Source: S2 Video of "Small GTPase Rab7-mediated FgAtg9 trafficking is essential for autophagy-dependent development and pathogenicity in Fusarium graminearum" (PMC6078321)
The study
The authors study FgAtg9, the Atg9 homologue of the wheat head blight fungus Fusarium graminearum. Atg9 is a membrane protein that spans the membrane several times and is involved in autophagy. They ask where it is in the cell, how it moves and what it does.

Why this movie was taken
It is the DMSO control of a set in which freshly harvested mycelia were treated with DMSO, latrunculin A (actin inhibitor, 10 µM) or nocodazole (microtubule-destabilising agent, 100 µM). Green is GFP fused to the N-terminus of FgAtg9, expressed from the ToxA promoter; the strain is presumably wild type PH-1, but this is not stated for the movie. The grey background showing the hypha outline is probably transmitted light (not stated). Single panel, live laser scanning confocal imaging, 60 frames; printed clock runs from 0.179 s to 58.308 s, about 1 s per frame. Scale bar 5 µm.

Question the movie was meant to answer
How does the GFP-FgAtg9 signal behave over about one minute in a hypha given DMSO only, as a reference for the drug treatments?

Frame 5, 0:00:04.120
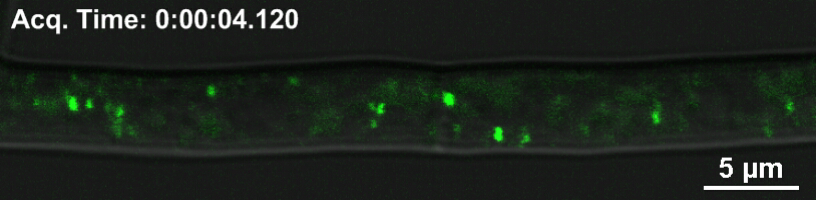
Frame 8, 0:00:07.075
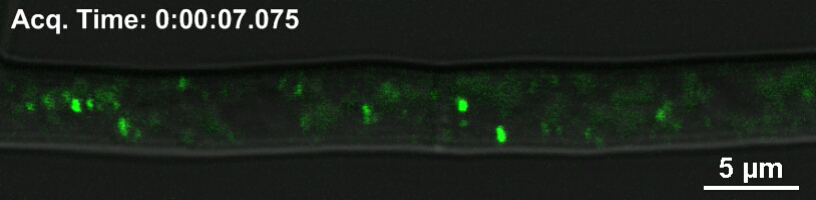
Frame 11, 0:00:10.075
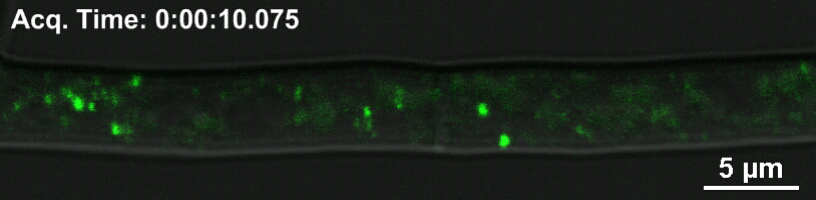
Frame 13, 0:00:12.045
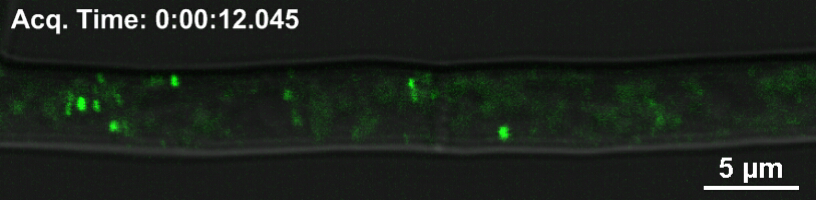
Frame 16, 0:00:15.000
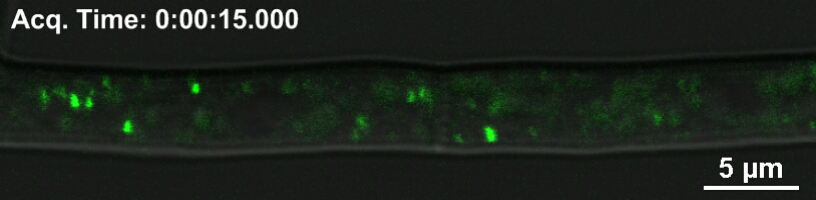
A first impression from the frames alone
The shuttling cortical FgAtg9 carrier keeps returning to, and pausing at, nearly the same place on the cortex. In the frames, a compact spot sits near one cortical position at 4-6 s. It runs about 4 µm to near the cluster by 10 s, comes back to about the same outer position at about 14 s (from the steps in the notes), goes inward again, and is back within roughly 0.5 µm of that position at 20-23 s. The notes treat the reversals as motor switching at no particular place. A repeated outer limit suggests instead that place sets the reversal: a track end, an obstacle or a docking site. The limit lies near the start of a zone that is poor in FgAtg9 signal. That one carrier makes all the visits is inference, because the spot is lost briefly around 20 s.

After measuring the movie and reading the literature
A shuttling Atg9 spot turned three times nearby
In one fungal thread, one bright spot (or two in succession) carrying the autophagy protein Atg9 ran back and forth over up to 4 µm and turned back three times within 0.15 µm of the same place; whether anything at that place causes the turn is untested.

What is untested comes first. The movie has no track or organelle label, one frame per second, and one path at this place, so cause and mechanism cannot be tested here.

What is seen. In the DMSO control a compact GFP-FgAtg9 spot runs back and forth beneath the upper wall. Centroids put its outer turns at 11.39, 11.54 and 11.49 µm along the hypha (frames 6, 15, 22): 3 of 3 within 0.15 µm, after inward excursions of 4.2 and 2.2 µm. The two inner turns, 7.16 and 9.37 µm, do not repeat. There is no drift and no repeated frame. The observation is confirmed with limits: pauses on 2 of 3 visits; about 1 µm inside the wall line, so only loosely cortical; and the spot is nearly lost at frame 20, so one carrier is secure for visits 1 and 2 only.

What lies there. A faint stationary FgAtg9 patch sits about 0.45 µm beyond the turn, brighter than both flanks in 46 of 48 carrier-free frames. The place is thus not simply the edge of an FgAtg9-poor zone. But 24% of positions on the strip lie within 0.5 µm of a patch peak, so the match could be chance.

Does place set the reversal? Models without a place give such clustering in 0.1-1.0% of runs, or 0.3-2.6% if any three outer or inner turns count. These numbers are post hoc, from one path among 46 tracks; 0 of 2 other many-turn tracks cluster so tightly; and a hard-end model with the end placed by hand gives the pattern in only 6.8% of runs. A place-linked limit is my leading reading at about 45%, coincidence about 35%. Docking is not shown.

Other movies. No clear repeat in 5 opened. Nocodazole has one suggestive spot, two turns 0.15 µm apart beside a dim body, but it merges with a cluster between them. Latrunculin A leaves 1 of 859 long steps, against 45 of 612 in DMSO, so nothing shuttles to test. S1 and S5 are too slowly sampled. The tracker did not recover the known carrier as one path, so its negatives are weak.

Source and literature. S3 Fig plots this movie with the carrier as unmarked dots; the passages read discuss mobility and actin dependence, not turning places. Reversal by motor competition is known. What is left as new is small: three coincident turns of one path. Faster imaging with labelled actin and late-endosome or Golgi markers, over many carriers, would decide it.

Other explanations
1. Motor switching at no particular place, three turns coinciding: about 35%. For: reversals arise from motors alone in vitro (PMC10662051); post-hoc choice; inner turns vary; 0 of 2 other many-turn tracks cluster. Against: 0.1-2.6% in the models before correction.
2. Elastic tether or confinement without a specific site: about 15%. For: many puncta wobble about a home position. Against: AR2 tether 1.0-1.4%; inner side varies.
3. Docking or exchange at the faint patch (a strong form of the favoured class): about 10% by itself. For: patch precedes and outlasts the visits; pauses on 2 of 3. Against: stops about 0.45 µm short, 1 of 3 visits without pause, no clear signal transfer.
4. Different carriers: about 30% for visit 3, under 10% between visits 1 and 2; this cuts across the above.
5. Artefact (drift, repeated frames, noise): under 5%. Out-of-focus motion may explain the f20 dimming and f25 loss.

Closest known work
Nearest opened: PMC6078321 (source; by passages and figures): same movie plotted, actin-dependent mobility, cycling to vacuole/autophagosome in starvation. Left as new: only the measured coincidence of three outer turns in one path, and the faint patch beside it.
PMC10662051 (opened by passages): vesicles with dynein and kinesin run, pause and reverse without regulators; same kind of motion, but microtubule, in vitro, no fixed site.
PMC4860496 (opened by passages): Aspergillus actin cables elongate and shrink at about 0.6 µm/s at tips; possible tracks with ends, no Atg9.
Not opened, abstract only: PMC13534743 (yeast Atg9 vesicles diffuse to formation sites); PMC4729957 and PMC6687201 (Atg17 and Atg11 tether Atg9 vesicles); PMC9298430 (ATG-9 cycling at synapses).
The searches found no report of an Atg9 carrier returning to a fixed turning point in hyphae; the search covers titles and abstracts of open papers only.

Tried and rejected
Drift, repeated frames, noise: rejected. Shuffled, persistent random and tethered models: unlikely, not excluded after selection. Automatic tracking for recurring turns in DMSO, S1, LatA and nocodazole: it failed its positive control in part, because it did not recover the carrier's whole path as one track, so its negatives are weak; S1 linking at 2 s in a crowded hypha is unreliable. Later visitors to the place in f26-60: none bright, only the faint patch. A bright spot appears at x about 175 in f52-60, near the second inner turn (x 177); taken as coincidence, and it speaks mildly against the outer place being unique.

